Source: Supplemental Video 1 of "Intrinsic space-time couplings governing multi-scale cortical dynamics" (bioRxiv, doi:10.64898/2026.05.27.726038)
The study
The authors built a widefield microscope (conformal immersion microscopy) whose custom lens fits the focal plane to the curved cortex, and use it through the intact skull of head-fixed mice to film electrical activity over the whole dorsal cortex.

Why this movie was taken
It is the example recording of the basic method, cited with spontaneous activity in quiet wakefulness; no drug or stimulus is mentioned. Excitatory cortical neurons express the voltage indicator ASAP7y (CaMKIIα promoter, virus injected behind the eye). ASAP7y is an inverse indicator, so the signal is plotted as -Δf/f: red (up to +5%) is depolarisation, blue (down to -5%) hyperpolarisation, white near zero. It is a population signal, not single cells. One panel: both hemispheres from above, midline vertical; areas are not labelled. Pixels are about 130 µm; no scale bar. Recorded at 333 frames per second (about 3 ms per frame), played at 1/3 speed; no clock is printed. Many frames in the file are repeats.

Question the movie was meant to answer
What does voltage activity across the dorsal cortex look like over space and time in a single recording?

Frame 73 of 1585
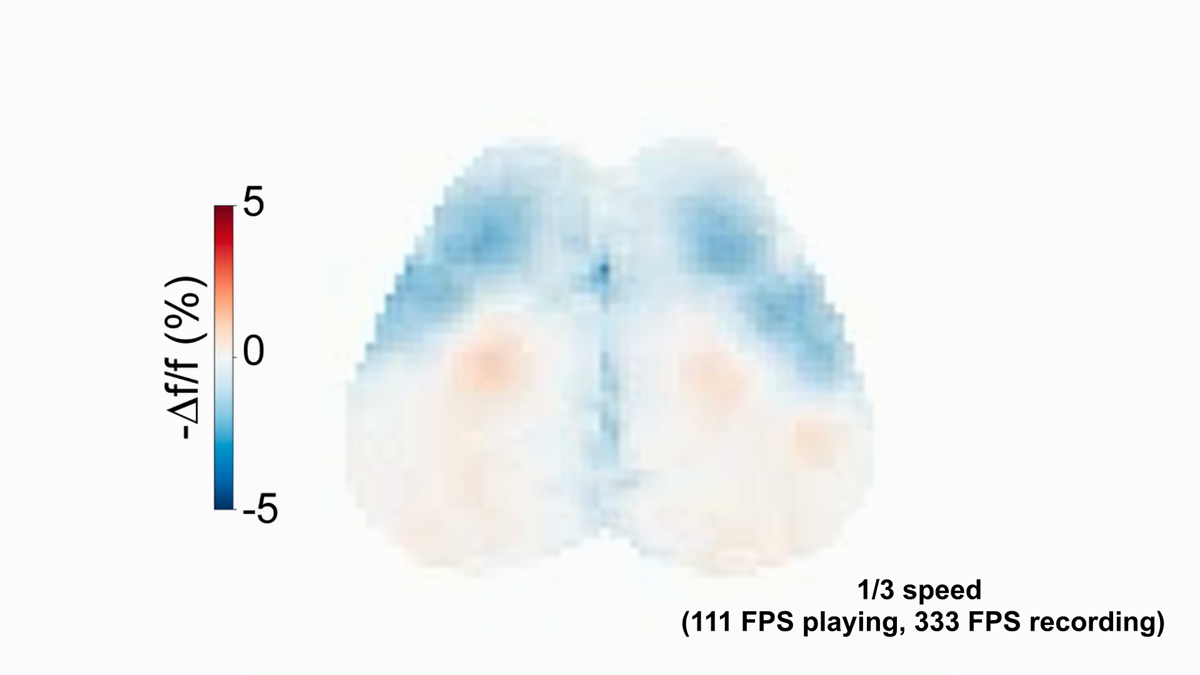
The system is the dorsal cortex of an awake, resting mouse, with motor areas toward the nose (taking the narrow end as frontal), somatosensory areas behind and to the side, and visual areas at the back. Its excitatory neurons carry ASAP7y in their membranes, so each pixel pools voltage from many cell bodies, dendrites and axons, probably weighted toward superficial layers. From other work, thalamic input, recurrent excitation and local inhibition push these populations up and down together within tens of milliseconds, while callosal axons help link matching areas across the midline. The recording asks how such swings are arranged over both hemispheres with no stimulus mentioned.

At this moment the cortex is split into front and back states. Frontal and anterolateral populations, probably motor and the face or mouth part of somatosensory cortex, are hyperpolarised by roughly 2%, which could reflect withdrawn excitation or active inhibition. Behind them, a paired patch, perhaps limb or trunk somatosensory cortex, is depolarised by about 1%, and posterior cortex sits near baseline. The near mirror symmetry suggests callosal or shared subcortical drive, but a small posterolateral depolarised patch appears in only one hemisphere, so coupling is incomplete. The midline signal lies over the sagittal sinus and may be blood-related rather than neuronal.

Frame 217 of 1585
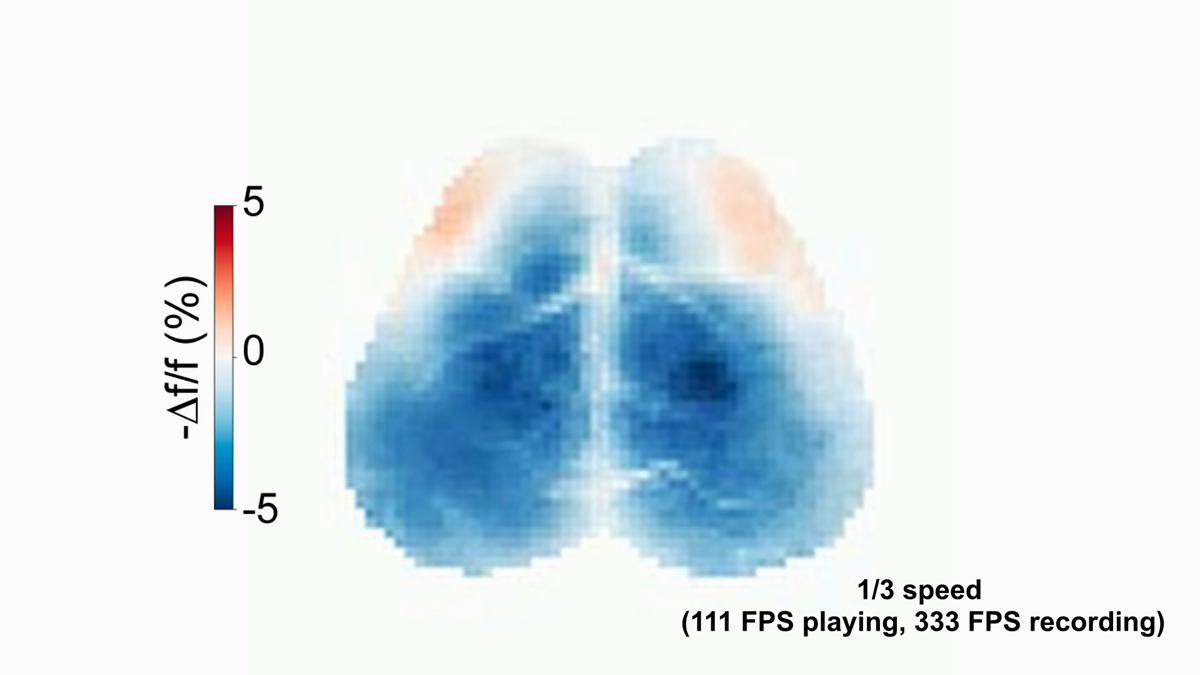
Frontal and anterolateral populations, probably motor and face cortex, flicker together in both hemispheres at about 5 cycles per second before the swing spreads to most of the cortex. Two early bursts reach 3-5%, with a dip to -3 to -5% between them. After the second burst the paired, probably limb or trunk, patches and their surroundings fall to -3 to -4% within about 0.2 s. The frontal flicker then continues between about +2-3% and -2 to -4% while posterior cortex stays within about 1%. Rhythmic face or tongue movement often accompanies such activity in other recordings, but none can be seen here.

In the last 0.2 s the order reverses. Retrosplenial and visual populations hyperpolarise to -2 to -4% first, while the limb or trunk patches still hold about 2%. The hyperpolarisation then takes in the patches, one hemisphere ahead of the other, and reaches -5% there, leaving the frontolateral edges about 1% depolarised. Thalamic and recurrent excitation probably falls area by area, though active inhibition could do the same; population voltage cannot separate them. The posterior start fits recruitment through association fibres, or staggered thalamic withdrawal.

The midline sinus and vessel-like lines stay near zero in the trough, arguing against a uniform brightness artefact. The interval lasts about 2 s.

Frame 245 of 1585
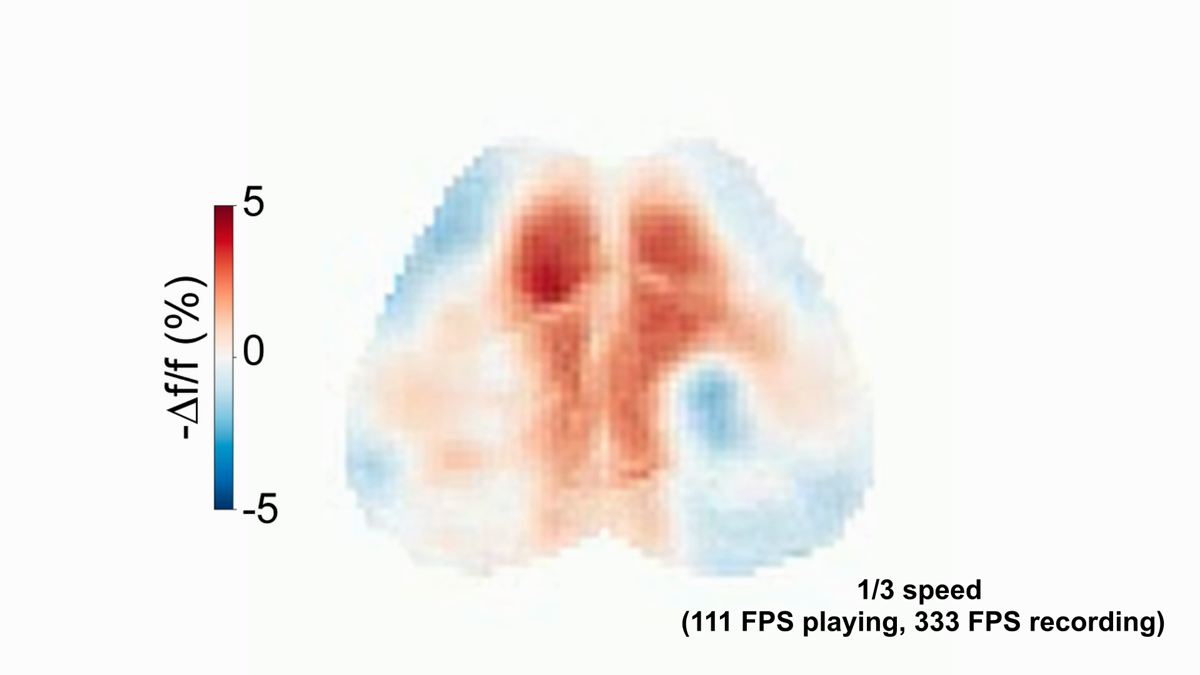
The cortex runs through more than one full voltage cycle, and medial populations lead both upswings. From the shared hyperpolarisation, strips beside the midline (probably secondary motor and cingulate in front, retrosplenial behind) depolarised first; most of both hemispheres then reached about 3-5%. The whole dorsal cortex then fell to -3 to -5%, deepest frontally. Posterior midline tissue recovered first, and medial cortex is now depolarised by 2-4% while lateral and posterior areas lag near or below zero. One upswing follows the other by roughly a quarter of a second.

The repeated medial-to-lateral order fits a spreading wave through association fibres, or a common thalamic drive reaching areas at different delays. The probable limb or trunk patches respond late: one stayed near baseline during the first upswing, and its counterpart in the other hemisphere is still about 2% hyperpolarised now. Local inhibition or slower recovery could hold them back, so coupling across the midline is flexible. The cycle is several times slower than a mouse heartbeat, about 12 per second in telemetry [PMC8802326], so together with the area-specific patches it is probably neuronal rather than cardiac.

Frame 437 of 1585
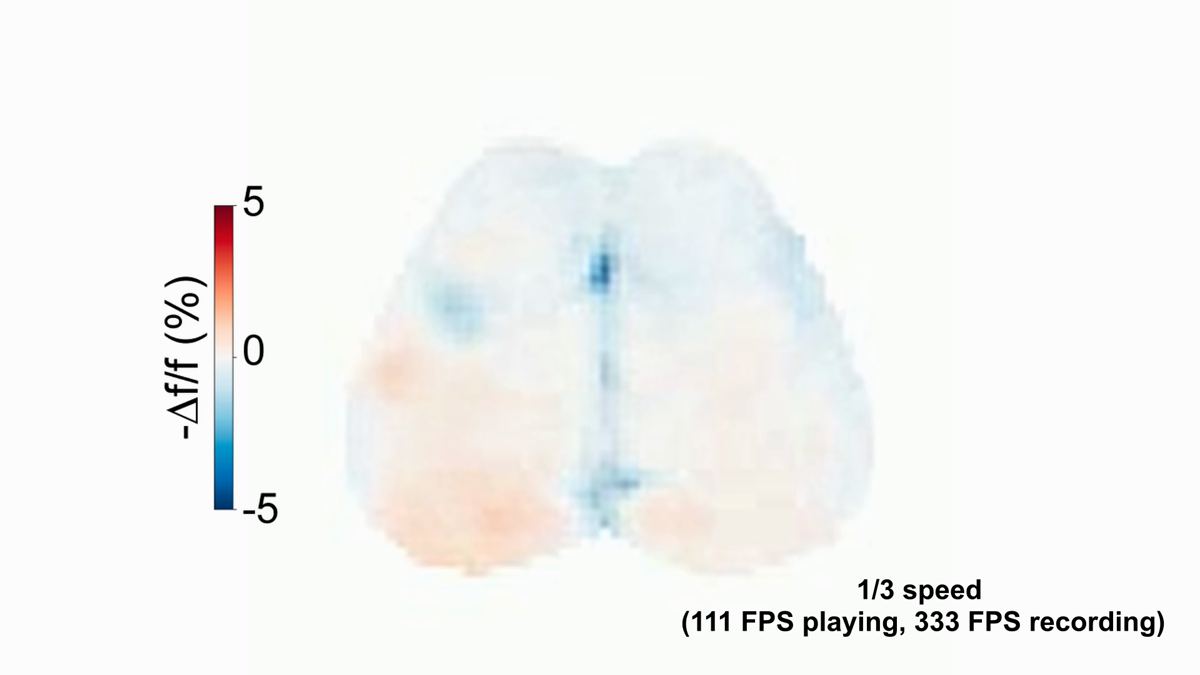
The cortex leaves the large shared swings and, over the next 2-3 s, settles into a low-amplitude, patchier regime. First the medial depolarisation breaks up: the limb or trunk patches dip, more in one hemisphere, then recover to 2-3% while retrosplenial cortex falls to about -3%, and frontal cortex follows with a weak, one-sided depolarisation. After that most populations stay within about 1-2% of baseline, interrupted by brief local dips: a frontolateral patch in one hemisphere, a paired dip in or near the limb or trunk patches, and a bilateral motor dip to about -3%. Now probable visual cortex is about 1% depolarised, more in one hemisphere, while a frontolateral patch is hyperpolarised on one side only.

Neighbouring populations are probably less synchronised, so their voltages partly cancel in each pixel. A small arousal shift can do this in other recordings, but no behaviour is shown here; weaker shared thalamic drive is another possibility.

The midline swings most: the sinus and a side branch stay positive for about half a second, then negative for nearly as long. That is far slower than a mouse heartbeat, about 12 per second [PMC8802326], and follows vessel shape, so slow venous blood-volume change or small brain motion is more likely than pulse or neuronal voltage.

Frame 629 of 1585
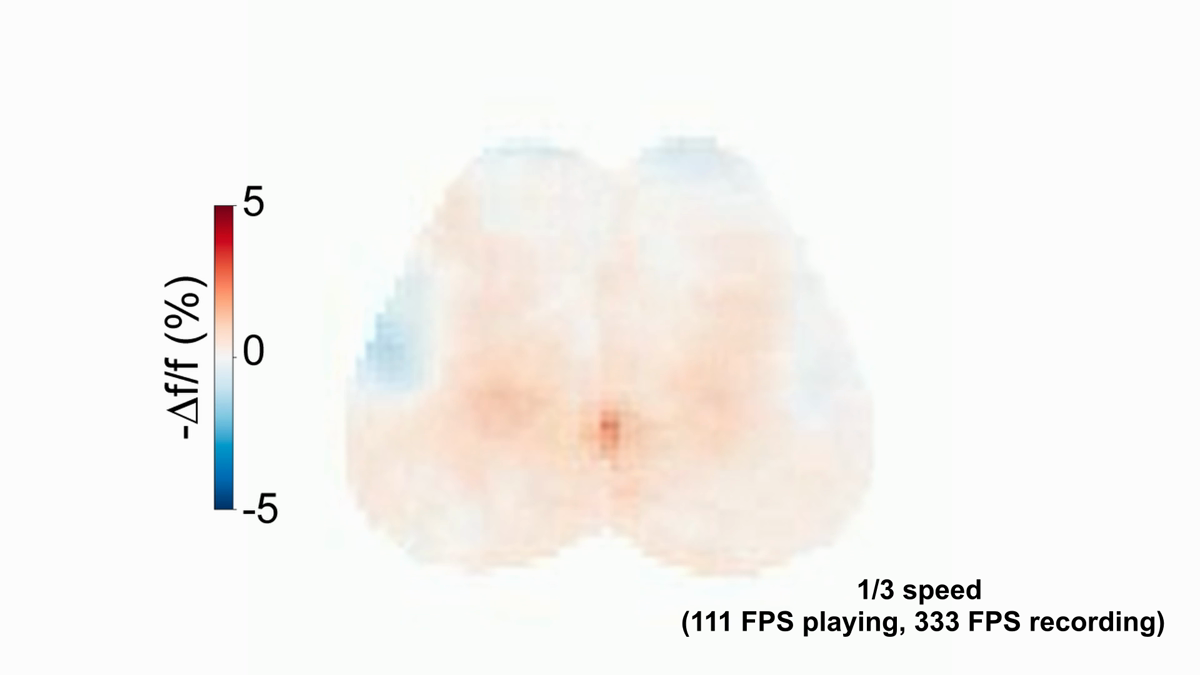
The cortex returns to large swings, so the quiet regime I described was only a lull, and two networks now take turns leading. Over the first second or more, retrosplenial, visual and cingulate populations alternate between about -3% and +3% at roughly 3 cycles per second, while paired lateral somatosensory patches go the other way, holding +1-2% in the posterior troughs. Other voltage imaging finds 5-Hz bouts shared by visual and retrosplenial cortex in awake mice [PMC12894671], so this may be a slower relative of that coupling.

After a shared trough and a strong parietal-limb depolarisation of about 3%, frontal cortex takes over. Motor and face populations swing from about -5% to +3%, back to -4%, then to about 5% in both hemispheres, each step taking about 0.1-0.2 s, while posterior-medial cortex runs opposite, at -1 to -3% during the surges. Separate thalamic inputs could produce this opposition, with local inhibition sharpening it; the groupings suggest several loosely coupled networks rather than one cortex-wide oscillator.

Now most areas are within about 1-2% of baseline, with paired weak parietal depolarisation and a one-sided lateral hyperpolarised patch. The compact midline spot may be vascular.

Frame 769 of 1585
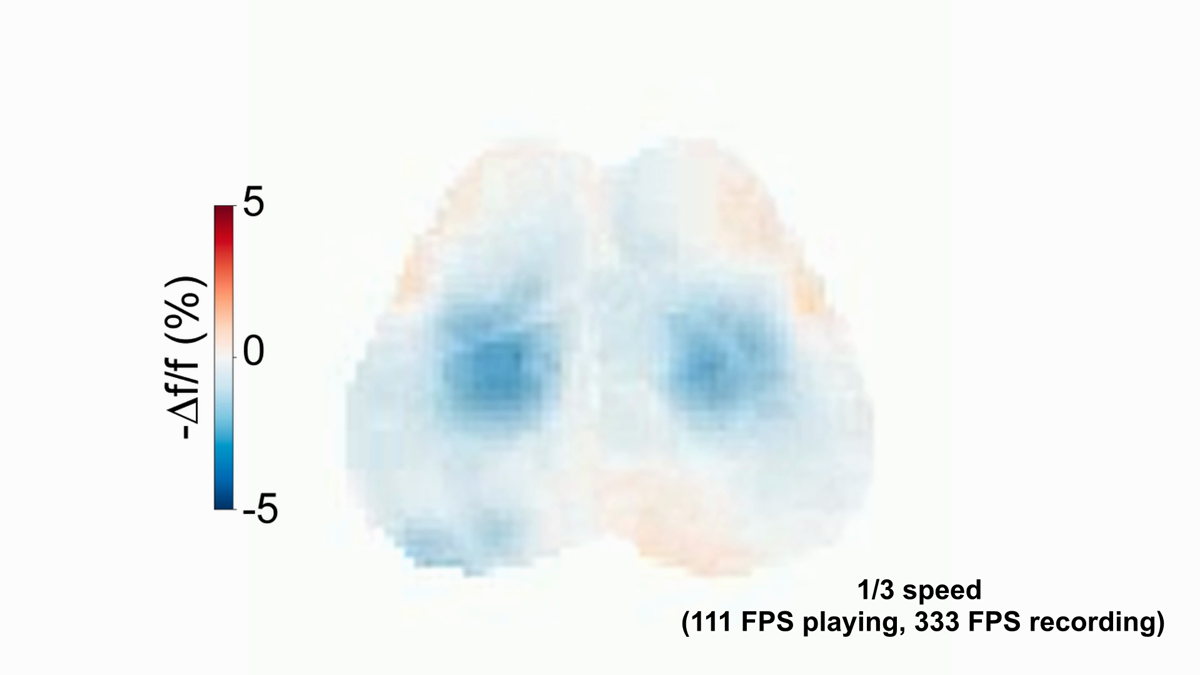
Frontal and anterolateral populations, probably motor and mouth or face cortex, surge repeatedly in both hemispheres, and the probable limb or trunk patches hyperpolarise straight after each of the two strongest surges. Over about 2 s the frontal peaks recur roughly four times per second, mostly at 2-3%, with dips to about -3 to -4%. At the first strong surge, 4-5%, the limb or trunk patches are already about 1% below baseline, and some 40-80 ms later they fall to -3 to -5% while visual cortex stays near zero. At the second, which saturates the scale frontally, they are at or just above baseline, and they are now back at -2 to -3% one sample later.

The same order followed the early frontal burst, so it is probably not chance, although three cases are few. Frontal output could recruit local inhibition in limb or trunk cortex, or one thalamic rhythm could excite one area while withdrawing from the other. Small face movements often accompany frontal activity in other recordings, but none can be seen here. Posterior cortex now differs between hemispheres, hyperpolarised on one side and weakly depolarised on the other.

Midline and branching vessel-like lines change sign independently of these patches, so they probably reflect blood or motion.

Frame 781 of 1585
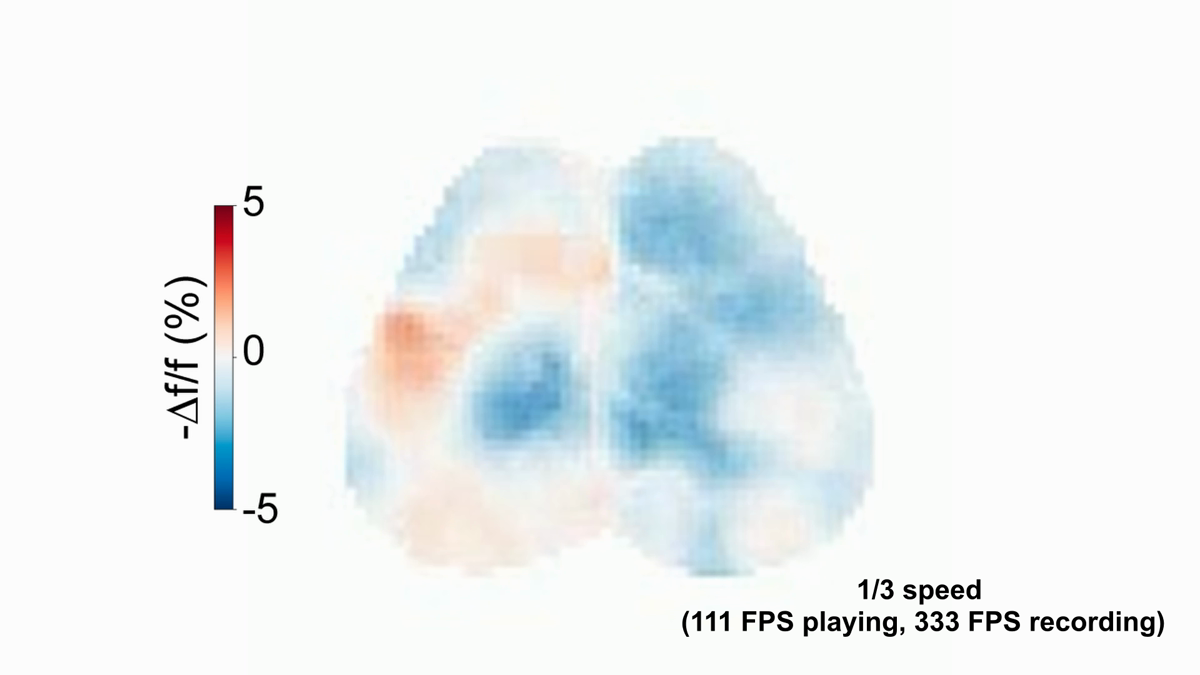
The probable limb or trunk patches turn out to be the early core of a much wider hyperpolarisation. Frontal and lateral populations in both hemispheres join it within about 40 ms, reaching about -3 to -4%, and the limb or trunk cores plus frontal cortex in one hemisphere deepen to about -5%, while posterior cortex reaches only -1 to -2%. The dip holds for about 0.1 s. Relative sparing of the back argues against a uniform brightness artefact. Shared thalamic or recurrent excitation probably falls across sensorimotor cortex, though active inhibition is possible; it deepens right after a frontal surge, so inhibition recruited by that surge is one candidate.

Entry into the dip is bilateral, but recovery is not. One hemisphere rebounds, with a lateral, perhaps whisker or face, patch at about +2% and a weaker band toward medial frontal cortex around a still hyperpolarised limb or trunk core. Known whisker-motor connections could link these areas. Frontal and medial cortex opposite remain near -2 to -3%.

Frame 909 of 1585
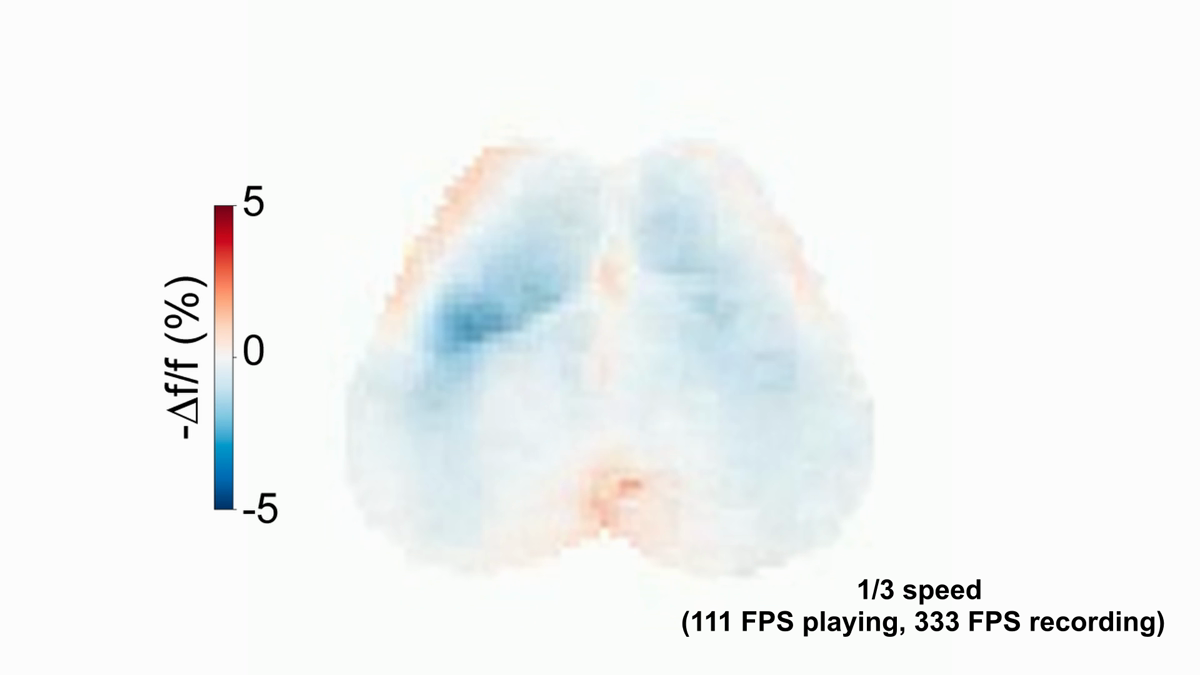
Posterior cortex, only weakly involved in the sensorimotor dip, now goes through a deep hyperpolarisation of its own, supporting separate, loosely coupled networks. As sensorimotor populations rebound to about 3%, one parietal region lags near -3%, then probable visual cortex dips to about -3% in the opposite hemisphere only. Anterolateral, probably mouth or face, populations surge to about 4% several times, with frontal dips between, and the last of this series saturates.

Motor and midline populations then drop to about -4%, but this time the limb or trunk patches stay near baseline, so their dip is not an obligatory sequel of a frontal surge. Over about 0.15 s the hyperpolarisation moves back: frontal cortex recovers while retrosplenial and visual populations fall to -3 to -5% in both hemispheres, with strips beside the midline. That shape matches known visual-retrosplenial-cingulate connections, so these areas probably lose shared thalamic or recurrent excitation together, although local inhibition could contribute.

After a lull near baseline, a brief bilateral face-cortex surge of 3-5% comes and goes within about 0.1 s. Now a frontal-to-lateral band, probably motor and anterior somatosensory, hyperpolarises by about 2% in one hemisphere and more weakly in the other. The hooked posterior midline signal keeps its shape through sign changes, so it is probably vascular.

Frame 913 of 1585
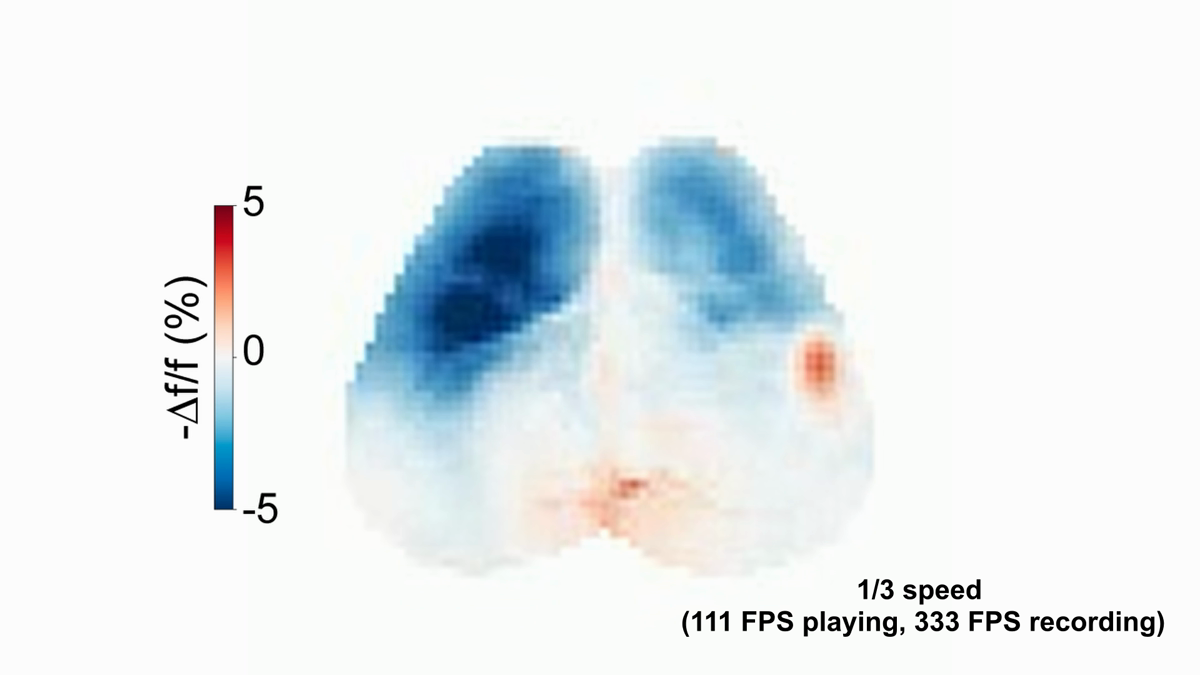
The frontal-to-lateral hyperpolarisation deepens in place instead of spreading backward. In the more affected hemisphere, probable motor and anterior somatosensory populations fall to about -5%. The earlier lateral core persists, a second core appears in front of it, and the anterolateral edge changes from weak depolarisation to hyperpolarisation. The opposite hemisphere reaches only about -3%. The posterior border barely moves, which suggests limits set by area-specific connections more than a wave crossing the cortex. Shared thalamic or recurrent excitation probably collapses within this network, although local inhibition remains possible.

Meanwhile, a compact lateral population in the less affected hemisphere depolarises to about 3%. It spans roughly 1 mm or less, using the stated pixel size, and lies in probable whisker, secondary somatosensory or auditory cortex. Its counterpart stays near baseline, so a focal, one-sided thalamic or local recurrent input is more likely than the shared bilateral drive. Visual cortex remains near baseline, again outside the sensorimotor dip.

